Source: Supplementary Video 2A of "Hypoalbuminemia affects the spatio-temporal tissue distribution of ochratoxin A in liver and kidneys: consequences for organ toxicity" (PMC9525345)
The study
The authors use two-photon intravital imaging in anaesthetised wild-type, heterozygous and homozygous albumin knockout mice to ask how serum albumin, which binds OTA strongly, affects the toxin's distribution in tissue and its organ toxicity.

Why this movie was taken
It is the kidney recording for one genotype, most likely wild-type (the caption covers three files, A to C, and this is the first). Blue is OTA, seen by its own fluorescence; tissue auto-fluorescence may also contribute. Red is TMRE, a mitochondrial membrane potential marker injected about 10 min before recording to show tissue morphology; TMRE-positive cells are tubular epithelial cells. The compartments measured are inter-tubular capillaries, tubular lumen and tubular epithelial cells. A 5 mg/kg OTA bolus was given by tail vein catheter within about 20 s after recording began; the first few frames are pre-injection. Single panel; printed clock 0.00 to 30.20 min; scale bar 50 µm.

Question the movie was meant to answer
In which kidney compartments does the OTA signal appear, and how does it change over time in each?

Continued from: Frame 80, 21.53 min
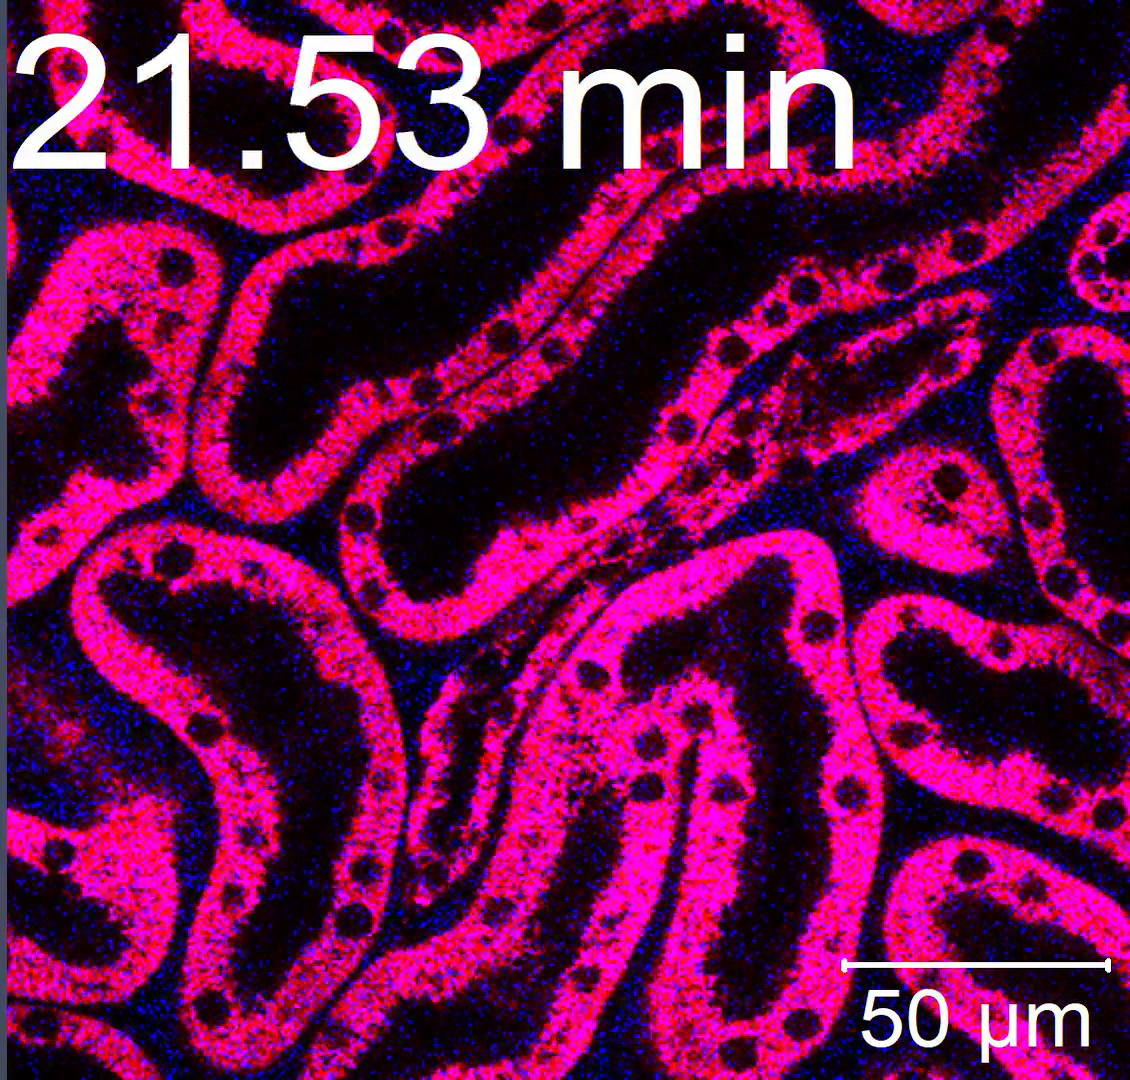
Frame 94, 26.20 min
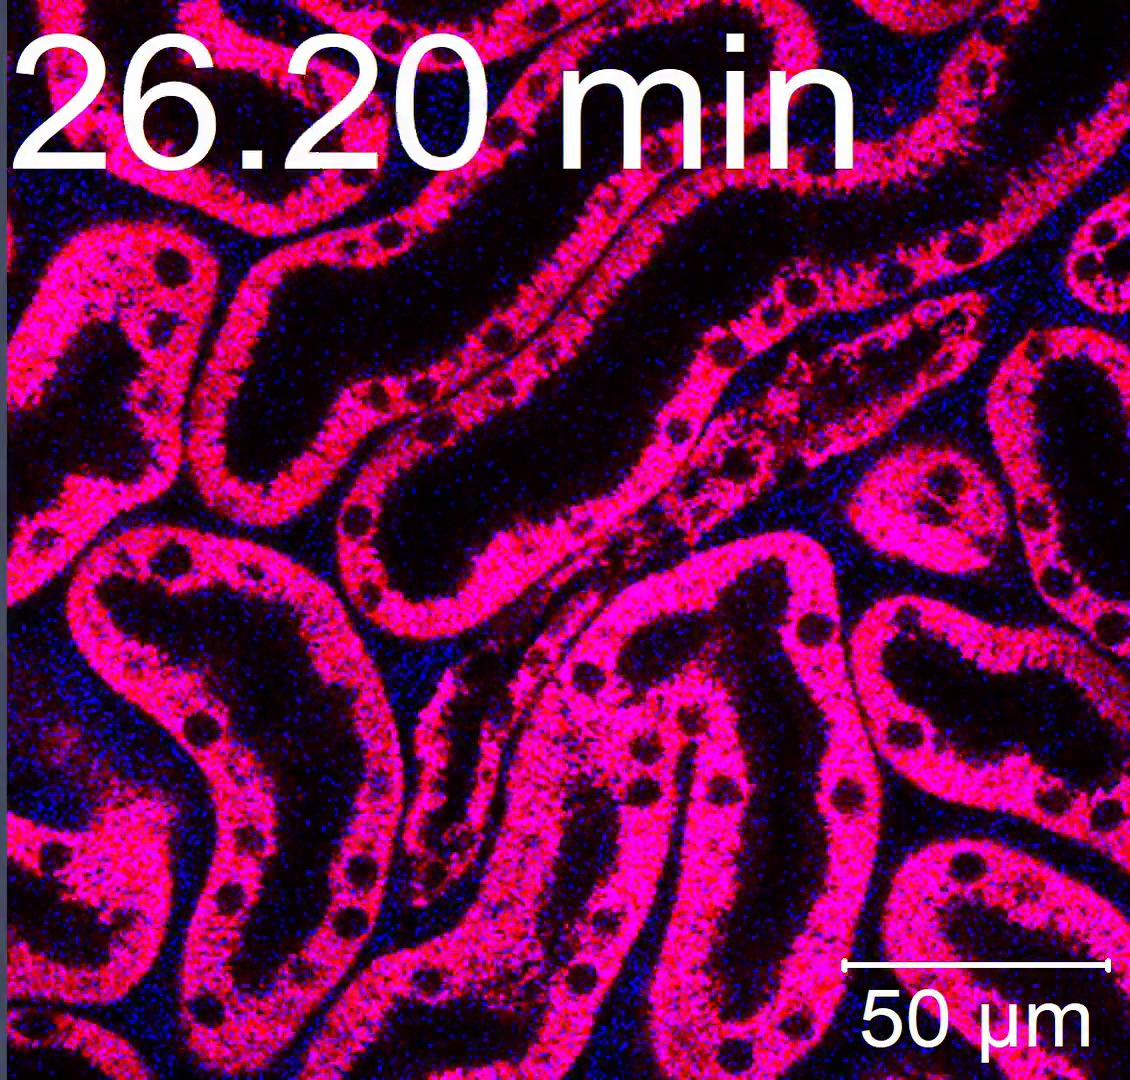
The kidney stays in its slow phase, with OTA still visible mainly in the blood. The inter-tubular capillaries keep their signal to 26.20 min with no clear drop since 21.53 min, so the modest decline of the middle minutes has levelled off. Near-steady plasma signal fits a large albumin-bound pool that gives up free toxin slowly. Lumens and nuclei stay dark, and the epithelium's OTA-channel signal does not rise above its auto-fluorescence.

The tubules also keep their structure. Their lumens remain open, with outlines roughly a tenth larger than at the start, and the epithelium shows no obvious swelling or shedding, so there is no sign of acute cell injury. The wider outlines could mean slight dilation, but a moved optical section would do the same. TMRE stays high in the wide tubules, and in several it forms fine streaks across the epithelium, probably mitochondria aligned with the basolateral infoldings they power. Nuclei beside one lumen blur and sharpen again while the surrounding TMRE texture changes reversibly, as a shifting optical section would produce. Half an hour is short for OTA injury, so this does not rule out later toxicity.

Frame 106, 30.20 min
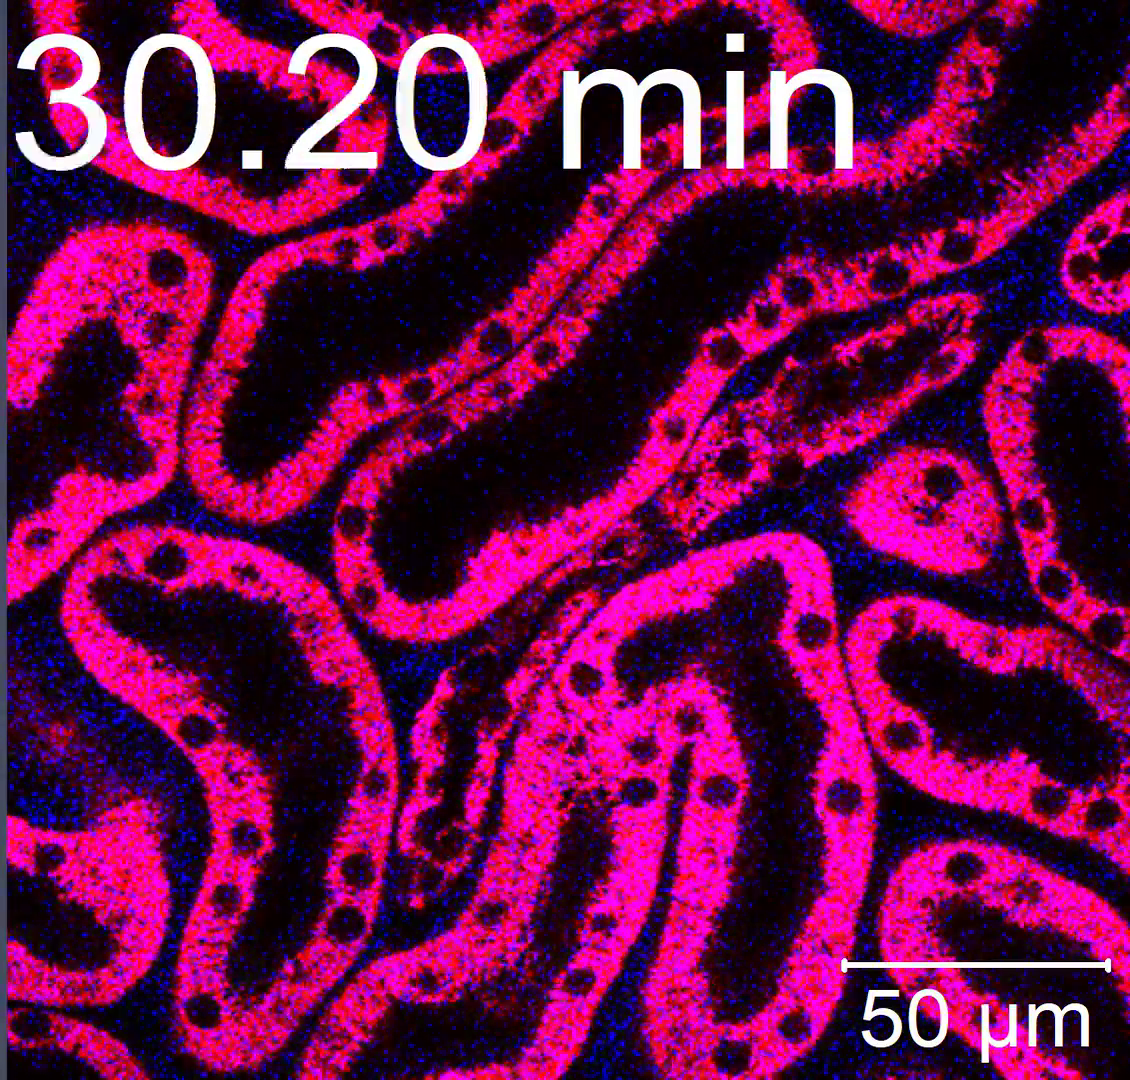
The kidney ends the recording with most of the visible added OTA still in the blood. The inter-tubular capillaries remain clearly labelled at 30.20 min, with no drop since 26.20 min and about four-fifths of the added signal they carried at 7.53 min. Delivery took seconds, whereas removal over half an hour is slight, as expected if albumin buffers the toxin and only a small free fraction can leave.

The lumens show only scattered noise and the nuclei stay dark, so apart from the brief filtered pulse of the first half minute, neither filtration nor secretion has put visible OTA into the tubules. The epithelium's OTA-channel signal does not exceed its pre-injection auto-fluorescence, leaving slow basolateral uptake unresolved. Albumin's role remains an inference here; comparison with the knockout mice would test it.

TMRE stays high in the wide tubules and the lumens remain open. The slender tubules have lost more TMRE signal, but their OTA-channel auto-fluorescence has fallen in proportion, which points to less cytoplasm in the optical section rather than depolarisation. Small TMRE-poor spots and nuclei come and go as the tissue shifts slightly.

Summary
The kidney cortex receives OTA through its capillaries, filters a brief trace of it on the first pass, and then keeps it largely in the blood while the tubular epithelium stays energised. At 0.00 min, TMRE reports polarised mitochondria throughout the epithelium and the inter-tubular capillaries are dark. The epithelium already gives signal in the OTA channel, most likely auto-fluorescence. The capillaries begin to label at 0.20 min and are labelled throughout by 0.23 min. A faint OTA pulse then crosses two wide, probably early proximal, lumens, peaking at 0.27 min and gone by about 0.33 min, with weaker signs in other lumens just after. Capillary signal drops by about a quarter after the first pass, holds steady to about 8 min, falls by about a fifth by 17–22 min and then levels off to 30.20 min. The epithelium gains only about 5% in the first seconds and does not build up.

From other work, plasma OTA is almost all albumin-bound, which limits filtration (PMC4848637). A short filtered pulse followed by a sustained plasma pool fits this in a probably wild-type mouse, but one genotype cannot prove it. TMRE remained high in the wide tubules and lumens stayed open, giving no sign of widespread acute injury.

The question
OTA appears first and lastingly in the inter-tubular capillaries: dark at 0.17 min, strongest at 0.23–0.30 min, and still present at 30.20 min at about four-fifths of the plateau of the first minutes. The lumens receive only a transient pulse of a few seconds around 0.27 min, at roughly a quarter of the capillary gain, and then stay at baseline. Free OTA is dimmer than albumin-bound OTA, so filtered amounts may be underestimated. The epithelium is only partly resolved: a small early rise could be slight uptake or glow from adjacent capillaries, and afterwards its signal does not exceed baseline, though auto-fluorescence could mask slow uptake. In the study's third kidney recording, presumably the homozygous knockout, capillary signal fades within about two minutes while lumens and epithelium carry OTA for minutes. That contrast supports albumin as the restraint here, and shows that such lumen and epithelial signal is detectable.

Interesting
1. The first-pass lumen pulse is short although the capillaries stay labelled. Probably the concentrated slug briefly carries more free OTA than albumin has bound, and filtration of visible toxin then falls as binding equilibrates (high confidence in the pulse, moderate in the cause). Slower infusion of the same dose should abolish it, and imaging a glomerulus and its early proximal tubule would time it.

2. The slender tubules, possibly distal or connecting segments, lose about 20–30% of their TMRE signal by 30.20 min, more than the wide tubules. Their OTA-channel auto-fluorescence falls by a similar proportion and nuclei come and go, so a shifting optical section is likelier than segment-specific depolarisation (moderate confidence). Z-stacks with segment markers and a vehicle-injected control would test it.

3. Epithelial nuclei stay dark in the OTA channel. Freely diffusing toxin should enter them, so cytosolic OTA is probably low, though protein-bound or organelle-held toxin could be missed (moderate confidence). Nuclear signal could be compared in knockout mice, with tissue OTA assayed chemically.

